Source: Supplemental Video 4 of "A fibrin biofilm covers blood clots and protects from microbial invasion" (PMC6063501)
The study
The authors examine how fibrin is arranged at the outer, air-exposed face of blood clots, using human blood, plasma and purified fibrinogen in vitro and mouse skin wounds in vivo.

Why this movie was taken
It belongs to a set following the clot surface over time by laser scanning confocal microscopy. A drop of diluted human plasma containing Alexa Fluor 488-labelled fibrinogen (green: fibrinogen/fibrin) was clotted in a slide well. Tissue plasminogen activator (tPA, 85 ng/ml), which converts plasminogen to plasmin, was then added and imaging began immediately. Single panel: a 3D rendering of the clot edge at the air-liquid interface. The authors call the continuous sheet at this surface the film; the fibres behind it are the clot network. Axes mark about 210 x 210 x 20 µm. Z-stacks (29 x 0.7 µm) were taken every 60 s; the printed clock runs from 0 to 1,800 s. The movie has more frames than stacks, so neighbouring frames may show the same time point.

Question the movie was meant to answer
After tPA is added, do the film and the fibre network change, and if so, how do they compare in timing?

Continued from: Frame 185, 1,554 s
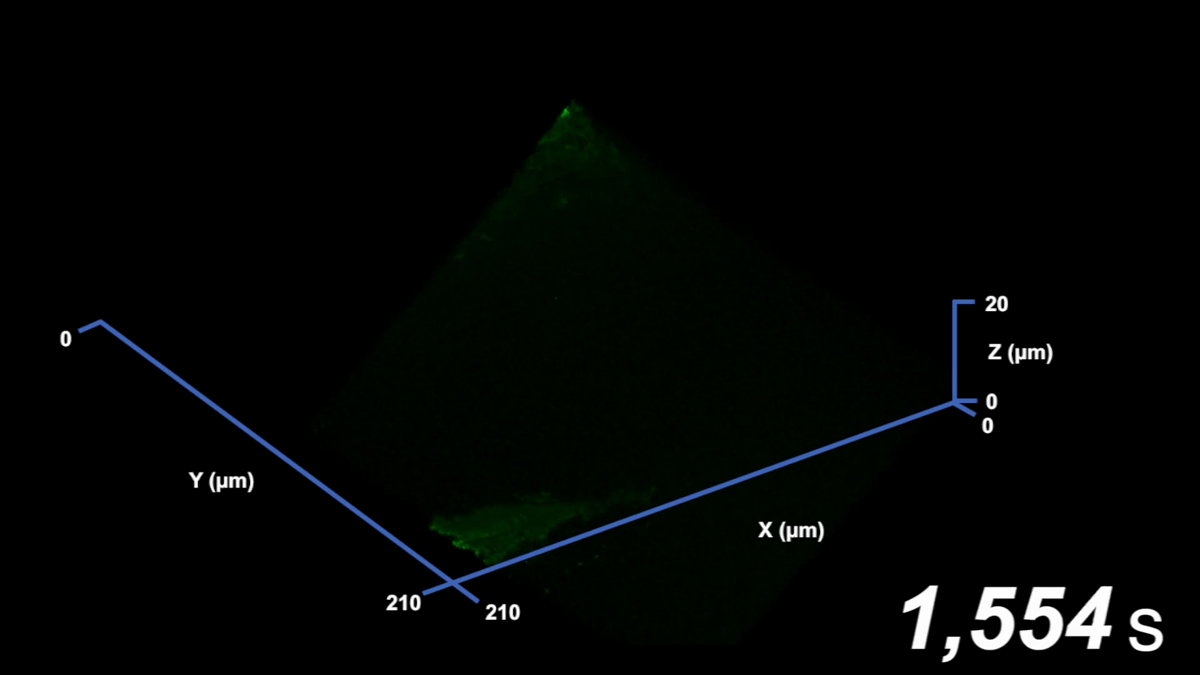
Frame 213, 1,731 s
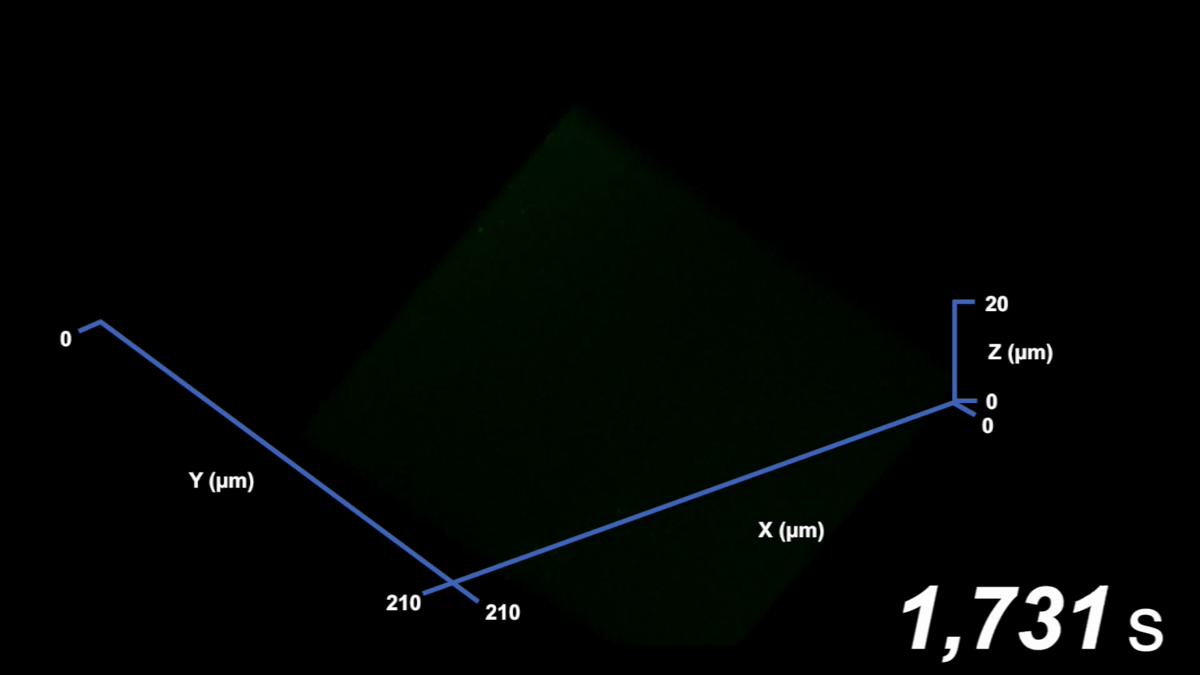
Fibrinolysis has now run essentially to completion in the imaged volume: no organised film or fibre network remains by 1,731 s. The network residue at the far corner shrinks from a small tangle to faint points along the volume's edge, still detectable at about 1,680 s and gone by 1,705 s. The film remnant retreats from both ends as it narrows, becomes a faint patch at about 1,705 s and is then lost. It also shifts slightly outward, so its last piece may have partly left the volume, but the shrinking and dimming favour plasmin digestion. Rows of specks outside the film at about 1,680-1,705 s could be fragments from its final breakup.

The haze left behind brightens by roughly 40% over this interval, both where the network was and on the film's air side. It is probably soluble labelled degradation products accumulating and spreading through the fluid, and its rise argues against simple loss of detection. Film and network are thus both lysable. The network fails first, but the last traces of the two vanish within one or two stacks of each other. Thicker packing, fewer exposed plasmin sites or slower enzyme access could explain the film's longer survival over most of its area, but this movie cannot distinguish them.

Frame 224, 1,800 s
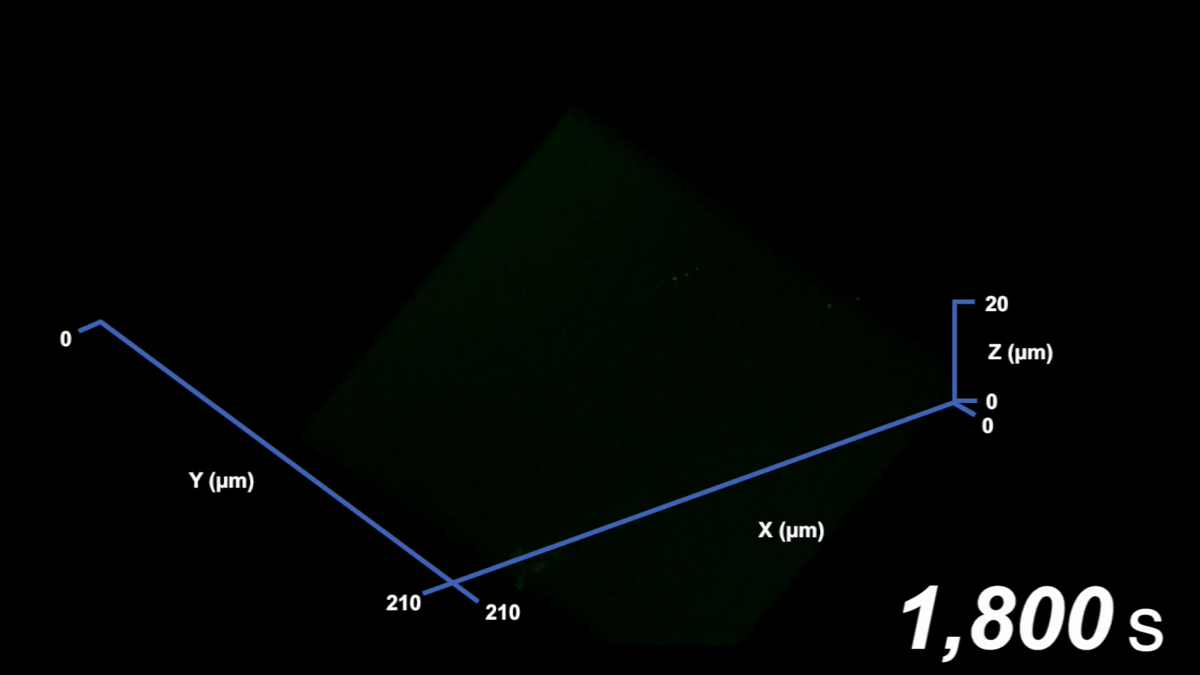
The clot stays dissolved: neither network nor film re-forms, so plasmin's digestion of fibrin has held to the end of the recording. That end is a single stack first shown at 1,756 s and held to 1,800 s. In it the diffuse haze is slightly brighter still, by about a tenth, consistent with labelled degradation products remaining in solution and spreading rather than polymerising again.

What still moves is debris. The specks present at 1,731 s are gone by 1,756 s, when a short row and a pair appear elsewhere in the cleared volume; the row is probably one drifting fragment caught in successive slices. A very faint wisp also appears at the near corner, slightly outward of where the last film patch was. It could be a scrap of film drifting back into view or a loose fibrin fragment, so completion means loss of organised structure, not of every piece.

The order of damage stands: the network fails first and is largely cleared while a sheet of film remains, but the last traces of both go almost together. One field cannot show whether that order is typical.

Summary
Fibrin in this plasma clot forms a porous fibre network inside and a continuous film at the air-liquid interface. From other work, tPA bound to fibrin converts plasminogen to plasmin, which cuts fibrin and exposes more binding sites, so lysis accelerates after a lag. Here both structures look intact at 243 s, although the network is already dimming while the film is not. Between about 311 and 450 s fibres joined to the film part, and from about 350 s the film's rim creeps inward. By 730 s the film buckles toward the interior without an evident hole, probably because cut fibres no longer hold it evenly. By 1,000 s a nearly fibre-free zone separates the film from the network along half the clot edge, and the film folds as a loose sheet. By about 1,151 s small gaps open in the film's tapering half; they widen and break through its border by about 1,275 s while deeper fibres persist. By 1,377 s the network is a strip along the far side and the film a ragged remnant. The last network residue is seen at about 1,680 s and the last film patch at about 1,705 s, both gone by 1,731 s. At 1,800 s a brighter haze, specks and a faint wisp remain.

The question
Yes: after tPA, both film and network change, and both are lost. The network shows damage first: it dims from the start and fibres part from the film by about 380 s. The film shifts from about 350 s, buckles by 695-730 s, is perforated from about 1,151 s and is the last to disappear. The movie clearly shows that both are lost within the same half hour, with overlapping breakdown; the 1,189 to 1,377 s frames show this best. It answers the timing only partly. The network leads through most of the lysis, but the final traces vanish only one or two stacks apart, too close to rank firmly. The printed clock also runs unevenly against the stacks (about 25-50 s each), the film partly leaves the volume, folding hides thinning, and there is one field and no matched tPA-free control. In the companion movie with purified proteins (Supplemental Video 5), the film is gone from the field by about 340 s while network remains beyond 400 s, so the order of final clearance is not fixed and may depend on where the lysis front enters.

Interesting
First, the film buckles and refolds as fibres fail (about 350-1,189 s), with the first inward creep greatest where attached fibres part. Fibrin fibres polymerise under strain (PMC4340865), so the network may hold the film in place and the film may be a flexible, self-supporting sheet. Inward rather than outward movement suggests lost bracing, pull from surviving fibres or fluid pressure. I am moderately confident of the link, less of its mechanics. Laser-cutting fibres behind the film without tPA would test this.

Second, network loss becomes a front retreating from the film side toward the far side (1,000-1,377 s), after earlier, more widespread thinning. In other work tPA introduced at a clot's edge also gives a moving front (PMC5547096). Plasmin activity may be higher near the exposed edge, or loosened fibres there may be swept away. The pattern is clear, the cause uncertain. Imaging labelled tPA and plasminogen, with tPA added from different sides, would separate these.

Third, the film breaks up by perforation as well as from its edges: specks gather, gaps open among them, and the gaps widen until they reach the border (1,101-1,275 s). Plasmin may attack weak or thin patches of the sheet and release particulate fragments as well as soluble products. I am fairly confident of the perforation but not of the specks' origin, since some could be fibre debris. Labelling film and interior fibrin differently, if feasible, or faster imaging of a film with few fibres, would show their source.

